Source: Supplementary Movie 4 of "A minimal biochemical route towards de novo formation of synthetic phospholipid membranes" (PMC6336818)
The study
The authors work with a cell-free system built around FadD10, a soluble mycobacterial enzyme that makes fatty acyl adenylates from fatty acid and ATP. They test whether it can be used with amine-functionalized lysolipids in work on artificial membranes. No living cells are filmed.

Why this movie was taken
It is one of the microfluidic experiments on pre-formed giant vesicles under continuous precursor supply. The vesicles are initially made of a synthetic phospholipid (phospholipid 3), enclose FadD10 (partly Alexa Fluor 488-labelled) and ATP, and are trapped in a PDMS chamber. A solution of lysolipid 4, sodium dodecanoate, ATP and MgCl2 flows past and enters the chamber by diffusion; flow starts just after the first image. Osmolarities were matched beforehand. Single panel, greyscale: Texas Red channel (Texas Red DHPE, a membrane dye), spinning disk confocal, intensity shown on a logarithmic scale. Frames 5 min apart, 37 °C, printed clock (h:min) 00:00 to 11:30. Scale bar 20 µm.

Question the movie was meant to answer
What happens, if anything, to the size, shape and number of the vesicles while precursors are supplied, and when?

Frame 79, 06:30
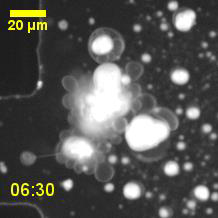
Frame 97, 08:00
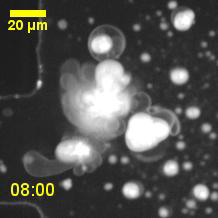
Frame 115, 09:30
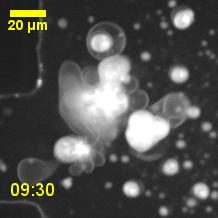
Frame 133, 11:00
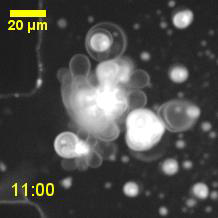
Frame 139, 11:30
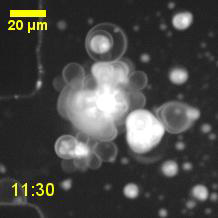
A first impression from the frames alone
A growing pouch appears to adhere to a neighbouring vesicle and draw to a point on it. At 08:30 the neighbour is a separate round vesicle beyond the pouch. By 09:30 the pouch has reached it. From 09:50 the pouch is a teardrop whose contours converge on the neighbour, which looks wedge-shaped and dimmer while staying in place. The neighbour is therefore the bright tip of the pouch rather than material made by it. Adhesion, partial wrapping, hemifusion or a narrow fusion pore could hold the point there. The notes describe the pouch shifting but not this contact, which could give exchange of lipid or contents between compartments. Simple overlap in projection remains possible.

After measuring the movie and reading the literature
Growing membrane pouch reaches a fixed neighbouring vesicle
In one movie, one membrane pouch swelling from an artificial vesicle reaches a smaller vesicle that does not move and seems drawn to a point on it, but whether the two stick together or merely overlap in the image cannot be decided.

What would settle this cannot be done with these files: there is no z-stack, no second dye and no contents channel. The claim also rests on one pouch and one neighbour in one movie.

A giant vesicle fed with lipid precursors throws out a pale, double-walled pouch. Its edge reaches a smaller bright vesicle at about frame 103, pauses, and covers the near half of it from about frame 116. From frame 118-119 to the end, the outline is a lemon or teardrop with the neighbour at one end. The neighbour was there hours earlier, so the pouch did not make it.

Two details offered by the first reader fail. The neighbour dims by 21 grey levels between frames 99 and 139, while five of five vesicles not in contact dim by 22 to 29. It is already oval before the teardrop, and its uncovered far edge stays within 0.1 px, no more coupled to the swaying pouch than an unrelated vesicle is.

Whether the point is an attachment is undecided. Against: the pouch rim slides about 5 px across the neighbour, and notches beside it are larger when the pouch draws back, as an overlap model also gives. The pouch also points briefly at two of three small fixed spots without dragging them. For: the notches are smaller than additive overlap predicts at one threshold (p = 0.025), borderline at a second (p = 0.060) and not at a third (p = 0.48). These tests treat correlated frames as independent. Notch values quoted from a check in my first version contained typing errors and are replaced.

The other movies point both ways. None of four shows a pouch held on a pre-existing neighbour. In Movie 5, however, a drifting pale vesicle carries a small bright body from frame 78 to 121, with the two staying 8-15 px apart in all 24 frames where the body is clear. Lasting attachment therefore does occur in this system, although how that pair formed is unseen. In the same movie a free vesicle touches a fixed spot and leaves, and in Movie 6 a pouch lies over a bright vesicle without pointing at it.

I put overlap with at most passing contact at about 50%, lasting adhesion or shallow wrapping at 43%, and hemifusion or a pore at 5%. The cause is inferred throughout; only the approach, the outline and the neighbour's stillness are seen.

The paper prints this field at 575 min in Supplementary Fig. 14b without comment. Fig. 3 and Supplementary Figs 13 and 15 do not address the contact. Adhesion and wrapping between giant vesicles is already characterised in 3D (PMC12636076), so even the adhesive reading is a new case of a known kind.

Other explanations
1. Lasting adhesion or shallow wrapping, about 43% (raised after the recheck). For: summed notch area, observed against additive overlap, is 86 against 149 px at level 65 (p = 0.025), 80 against 132 at level 75 (p = 0.060), and 196 against 219 at level 85 (p = 0.48). Against maximum overlap it is smaller at all three levels (p = 0.0016 or less). Observed is below additive in 15, 11 and 11 of 21 frames, equal in 1, 6 and 2, above in 5, 4 and 8. Frames are serially correlated, so these p values are optimistic. The lower flank bulges 0.75 px against 0.2 or 0.0 in models, but the upper flank bulges less than the models (0.41 against 3.16 or 2.45; brighter template, unreliable). In Movie 5 the bright body is clear (at least 2.2 times the median of the pair) in 24 of 45 frames from 77 to 121, always 8-15 px from the pale body's centre while the pair wanders tens of px; frames 96-98 are out of view. That body may instead be budded membrane on a neck. Against: notches at frames 119-121 and 124; N is never pulled (weak evidence if N is stuck to the floor).
2. Hemifusion or narrow pore, about 5%. No step in brightness, no excess dimming; the one shared dye cannot test exchange.
3. The pouch made N: excluded, N is there at frame 60.
4. Drift artefact: rejected, reference residuals 0.03-0.21 px.

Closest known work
Nearest opened: PMC12636076 (passages). Small giant vesicles adhere to larger ones by depletion attraction, with shallow to deep wrapping and shape change seen in 3D. Same geometry if adhesion is real here; it differs in having a designed attraction, z-stacks and no lipid synthesis. Left as new: at most that a pouch made during lipid synthesis meets a neighbour and may stick.
PMC6336818 (source, opened): field printed in Supplementary Fig. 14b, contact not discussed.
PMC6336860 (passages): giant vesicles budding and dividing on in situ phospholipid synthesis; the passages read describe no pouch held on a neighbour.
PMC5374201 and PMC7615193 (search abstracts only): hemifusion between giant vesicles by SNARE proteins, and effect of membrane tension on hemifusion.

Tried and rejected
(a) Flank-residual test: early, too-bright template, and several level-65 fits failed; replaced by a mirrored, dimming-scaled template and a notch measure. (b) Statistics in a check: mistyped values and wrong threshold label; replaced by a check. (c) Notch area as proof of adhesion: threshold-dependent (p = 0.025, 0.060, 0.48). (d) N's thresholded centroid seems to drift about 1 px in y, but pouch light biases it; the uncovered far edge was used. (e) First pair measurement in Movie 5 failed (wrong folder); repeated in a check. (f) My first statement that nothing like attachment occurs in other movies: withdrawn after Movie 5. (g) Searches for vesicle bridging or fusion during growth gave no closer match.

